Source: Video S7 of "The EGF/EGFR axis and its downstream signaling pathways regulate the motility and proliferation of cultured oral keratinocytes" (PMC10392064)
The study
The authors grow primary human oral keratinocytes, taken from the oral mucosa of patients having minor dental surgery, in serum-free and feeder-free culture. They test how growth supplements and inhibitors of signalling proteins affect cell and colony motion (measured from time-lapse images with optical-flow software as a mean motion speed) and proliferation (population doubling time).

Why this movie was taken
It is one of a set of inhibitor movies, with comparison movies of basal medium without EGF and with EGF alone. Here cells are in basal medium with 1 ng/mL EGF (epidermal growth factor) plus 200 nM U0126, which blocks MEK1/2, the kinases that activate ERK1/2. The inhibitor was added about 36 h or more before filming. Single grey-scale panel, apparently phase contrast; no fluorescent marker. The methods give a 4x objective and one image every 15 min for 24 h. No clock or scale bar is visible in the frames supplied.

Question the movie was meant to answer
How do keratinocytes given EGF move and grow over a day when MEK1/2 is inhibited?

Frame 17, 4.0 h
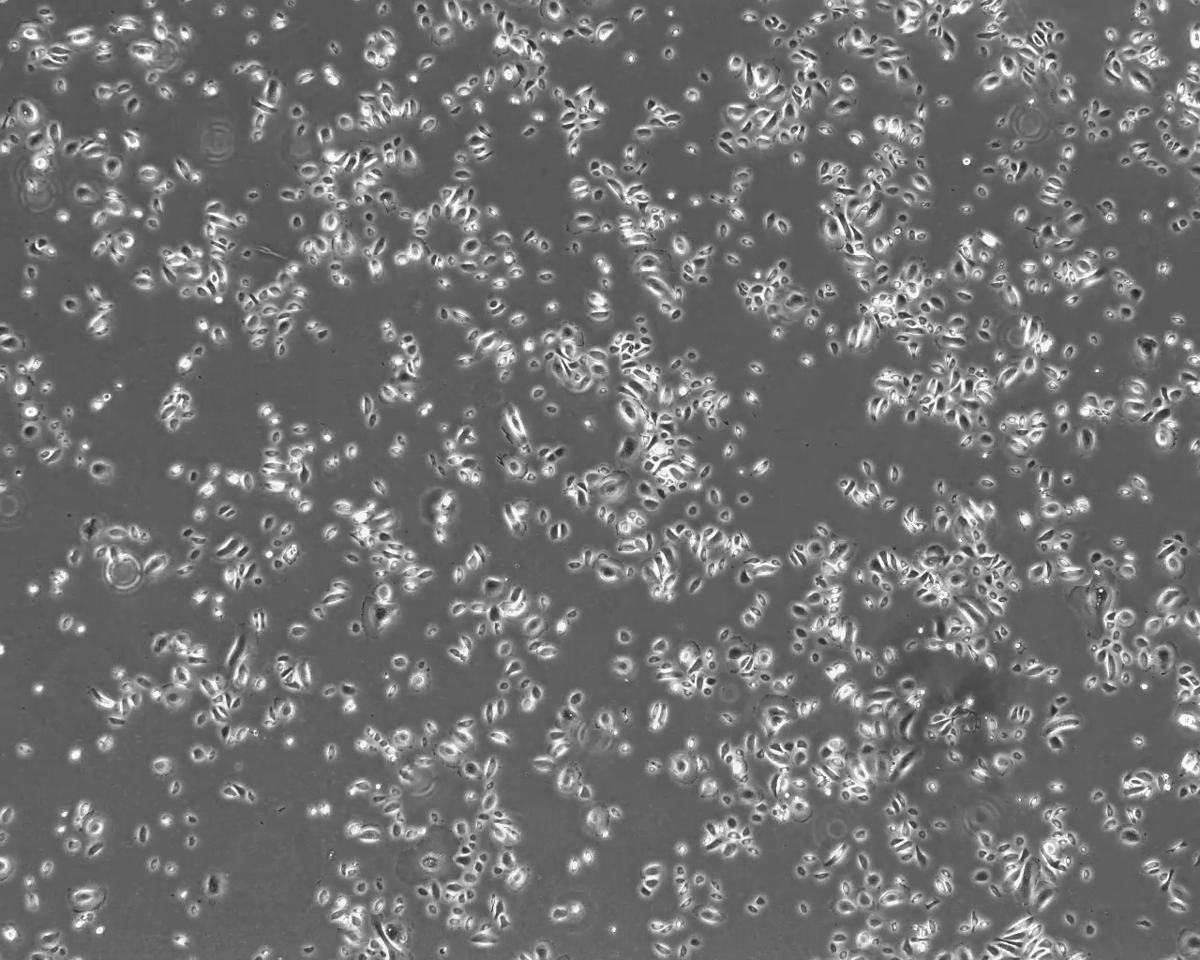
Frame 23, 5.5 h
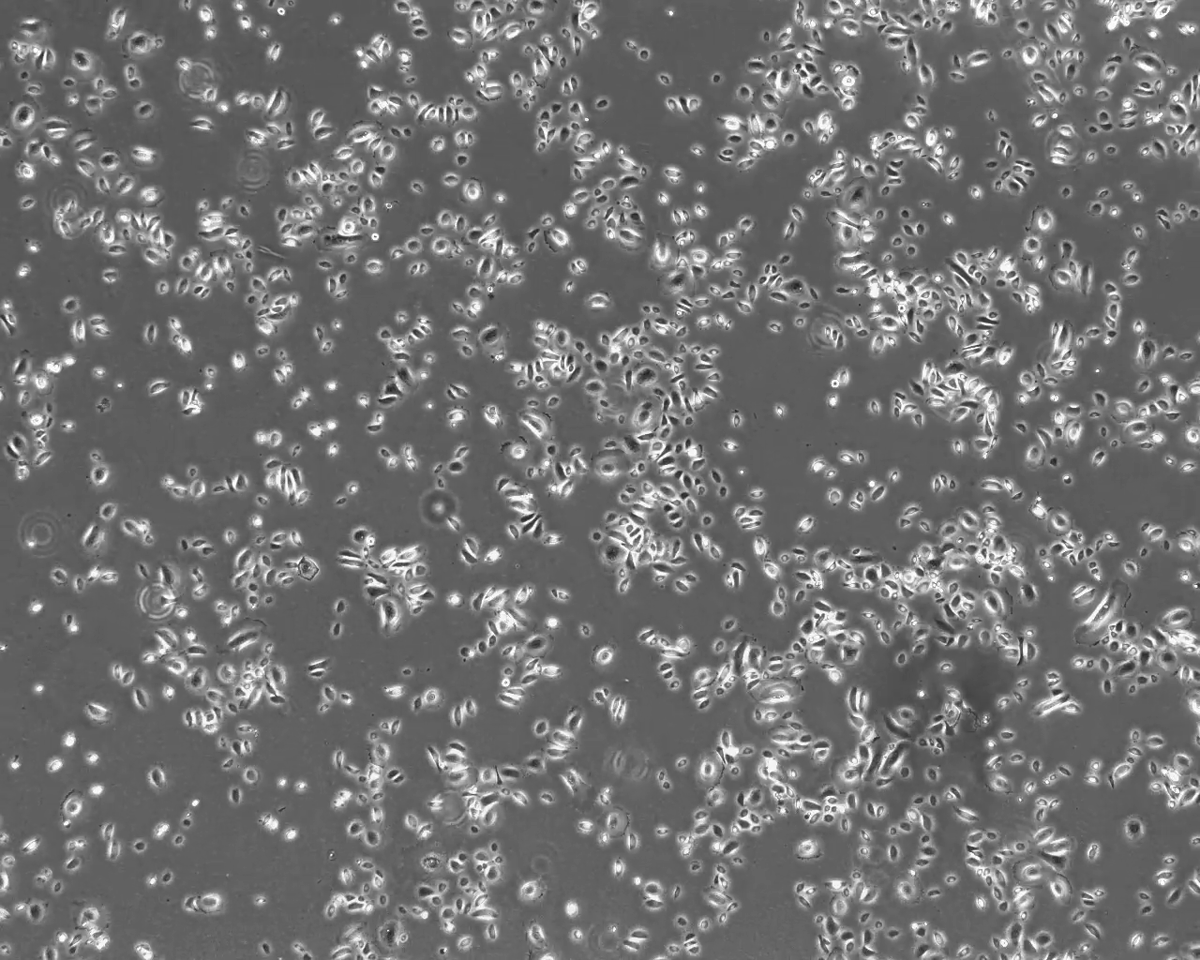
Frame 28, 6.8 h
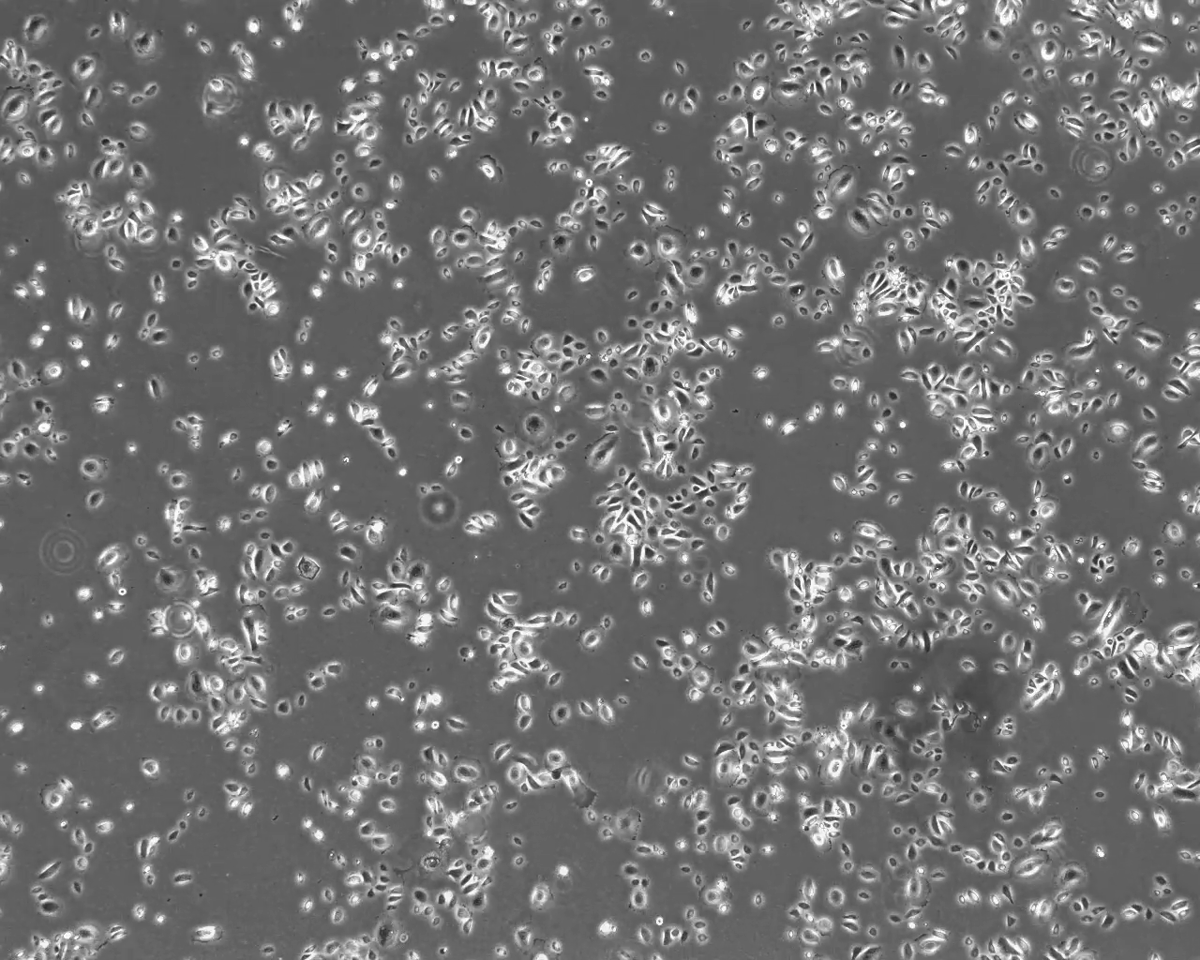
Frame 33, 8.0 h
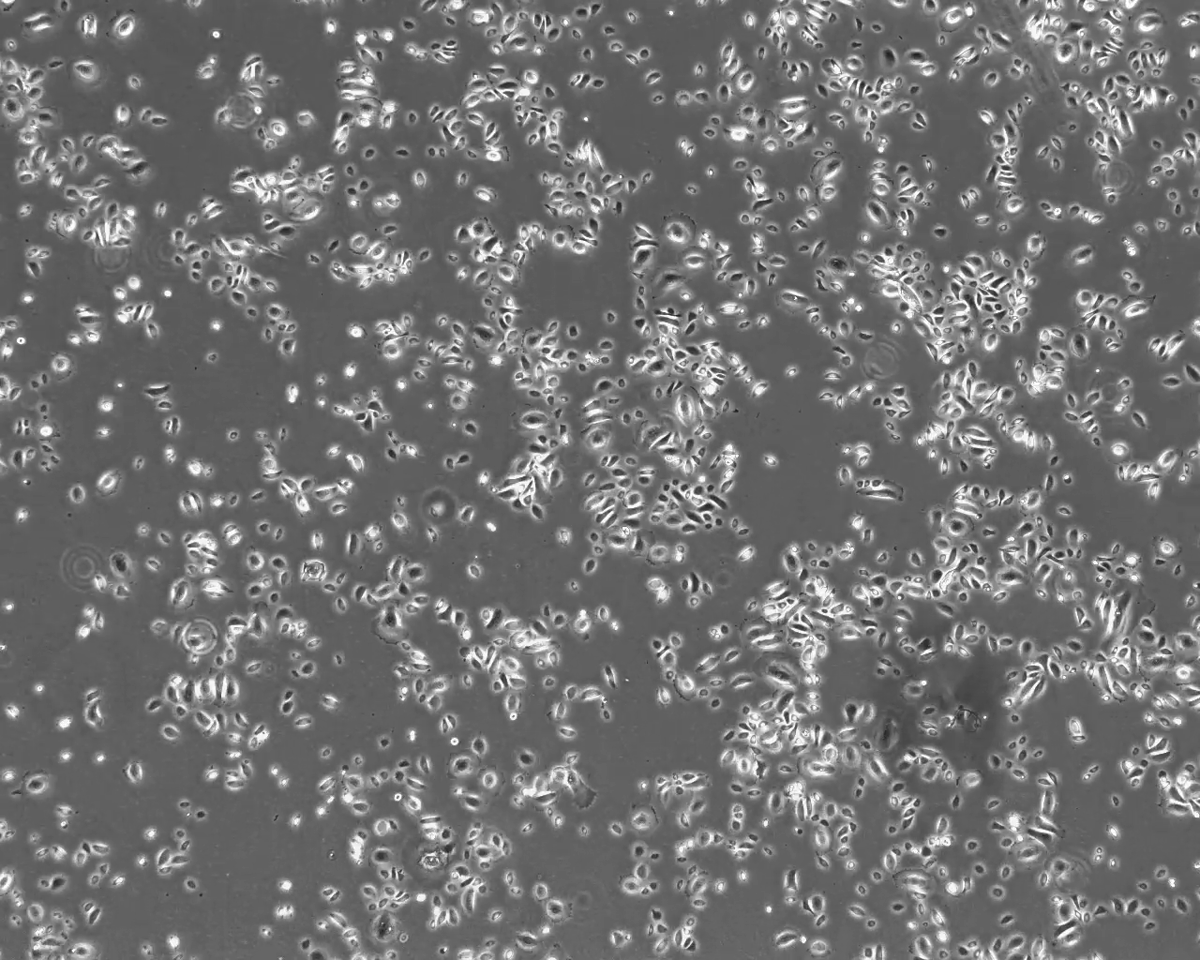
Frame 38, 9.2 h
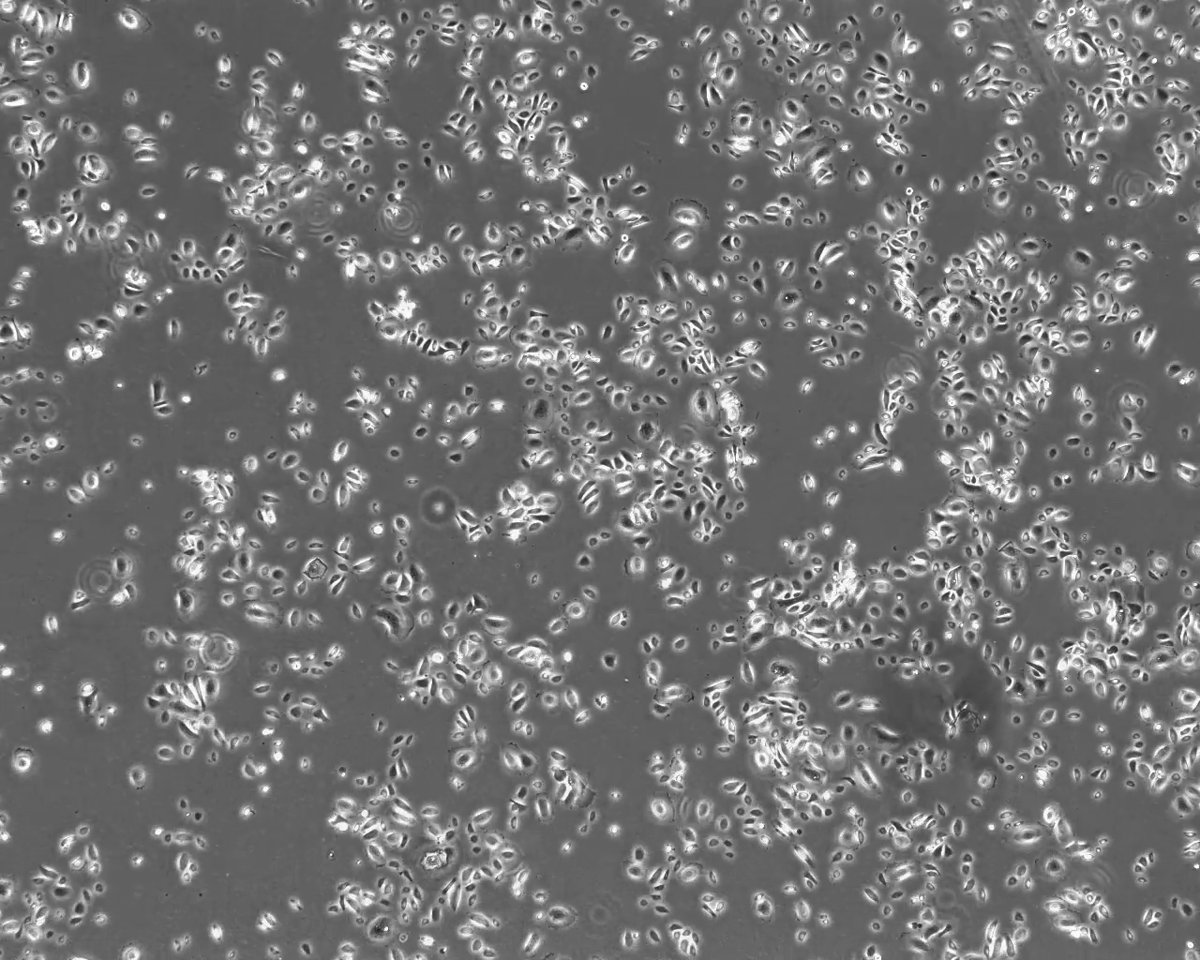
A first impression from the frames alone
A large cell crosses the clearing on a nearly straight, nearly constant-speed path for most of the day, sideways to its long axis. Seen: small neighbours reverse, swap partners and scatter within an hour, but this cell creeps the same way in every close-up from about 8.8 h to 24 h, and notes trace it for about 20 h. It covers roughly 0.8 small-cell lengths per hour with little sideways deviation. Its lamella stays on the leading side while its body goes from long to rounder to long and small cells gather, pass and leave. The smudge stays put, so this is not stage drift. Known: keratinocyte persistence depends on stable Rac-driven lamellae and adhesion. Inference: polarity in this cell is locked and insensitive to contact, by a strong front, high adhesion or slow adhesion turnover under partial MEK block. It may be a differentiating or polyploid cell that keeps a motor programme.

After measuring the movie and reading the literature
Large mouth-lining cell crawls straight for twenty hours
A large fan-shaped cell from the lining of the mouth crawls broadside in an almost straight line for 20 hours, and so does at least one other large cell in the same film, which fits the known way single keratinocytes crawl.

Two limits come first. Whether small neighbours really turn more often could not be tested: they move too far between 15-min frames, and the check montage showed that most automatic small-cell tracks were wrong. And the role of MEK block cannot be judged, because no donor- and density-matched control is available.

What is seen is clear. One large flat keratinocyte, inspected in every frame from 4 h to 24 h, creeps 282 pixels to the right with only about 4 pixels (SD) of sideways deviation. It has no hour of backward motion, and its hourly speed varies by 16%. Its ruffled lamella leads and its body lies roughly across the path; this orientation is judged by eye, since the automatic outline failed. The dish is not sliding: a scratch on the substrate stays in place, and other large cells go other ways.

The cell is not alone, nor is it the rule. Of 11 usable large cells, 2 are straight for 20 h (0.987 and 0.975) and 6 reach 0.96 or more over 8-h windows; the other 5 range from 0.88 to 0.48. Three of the six are less straight (0.84-0.88) over their whole tracks, which include tracker slips. Eighteen of 29 seeded cells were dropped, mostly because the tracker lost them, which favours cells that hold their shape and course.

The best explanation is the ordinary fan-shaped crawling of human keratinocytes, described for epidermal cells in PMC10881163 and, as a D-shape, in PMC7067805. The molecular basis is inferred from those papers and untested here. Small cells come close to its front without reversing it, but contacts were not scored, so contact insensitivity is not shown. Nothing here tests ploidy or differentiation.

In the EGF-only movie 0 of 3 usable cells are as straight (0.83-0.85), in a denser field. In the STAT3-inhibitor movie, without U0126, 1 of 5 reaches 0.98 over 8-h windows. These counts neither support nor exclude an effect of MEK block.

Fig. S2, the source paper's figure for this experiment, plots population speed, doubling time and blots; no single-cell path was found in the text searched. What is left as new is one long example, in oral cells in a crowded field, of a known behaviour. Faster imaging with nuclear labels in matched EGF and EGF plus U0126 wells would test persistence by cell size.

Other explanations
1) Stage or image drift: excluded by the fixed scratch and by other cells' directions. <1%.
2) Identity swap in frames 17-97: <2%; each frame inspected.
3) Partial MEK block locks polarity: about 10% as a contributor. For: 6 of 11 here reach >=0.96 against 0 of 3 with EGF alone. Against: tiny, hand-picked and tracker-selected samples; EGF-alone field denser and grouped; 1 of 5 reaches 0.98 without U0126 in the STAT3 movie; 5 of 11 with U0126 do not. The needed test, donor- and density-matched wells, cannot be run here.
4) Differentiating, senescent or polyploid cell: cannot tell; no marker. It is large and was not seen to divide in frames 17-97. Compatible with the best explanation.
5) External guide (groove, flow, gradient, laid matrix track): about 3-5%. For: the two straightest cells both go nearly rightward (7 and 12 deg). Against: others go 147, 70 and -125 deg; no groove seen along the path.
6) Selection of the straightest cell: partly true; it has the highest whole-track straightness of those tracked.

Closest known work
Nearest: PMC10881163 (opened, passages): normal human epidermal keratinocytes migrate persistently via a single stable broad protrusion and stable broad rear; fan-shaped polarity tied to persistence, citing Frank and Carter 2004 (not opened). Same: shape, leading lamella, persistence. Differs: epidermal not oral; no MEK inhibitor. Left as new: only a 20-h example in oral cells in a crowded field under U0126.
PMC7067805 (opened, passages): single primary human epidermal keratinocytes take a D-shape with large front lamellipodium; 13 cells below and 14 above directionality 0.84, from 30-min recordings. Same: shape, and cell-to-cell range of straightness. Differs: short, sparse, on fibronectin.
PMC5039689 (abstract only): persistence of fan-shaped keratocytes depends on rigidity and alpha5beta1. 
PMC6904747 (abstract only): locomotion of keratinocyte stem-cell colonies, not this mode.

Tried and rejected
Smudge as drift control: may be in the light path; replaced by a substrate scratch. Small-cell tracks: failed the montage check, so the size comparison is dropped. Automatic outline orientation: merged with neighbours or broken. Large-cell tracks that slipped or ended early: 18 of 29 dropped here, 7 of 10 in EGF alone, 5 of 10 in the STAT3 movie; one script error on the first small-cell attempt.

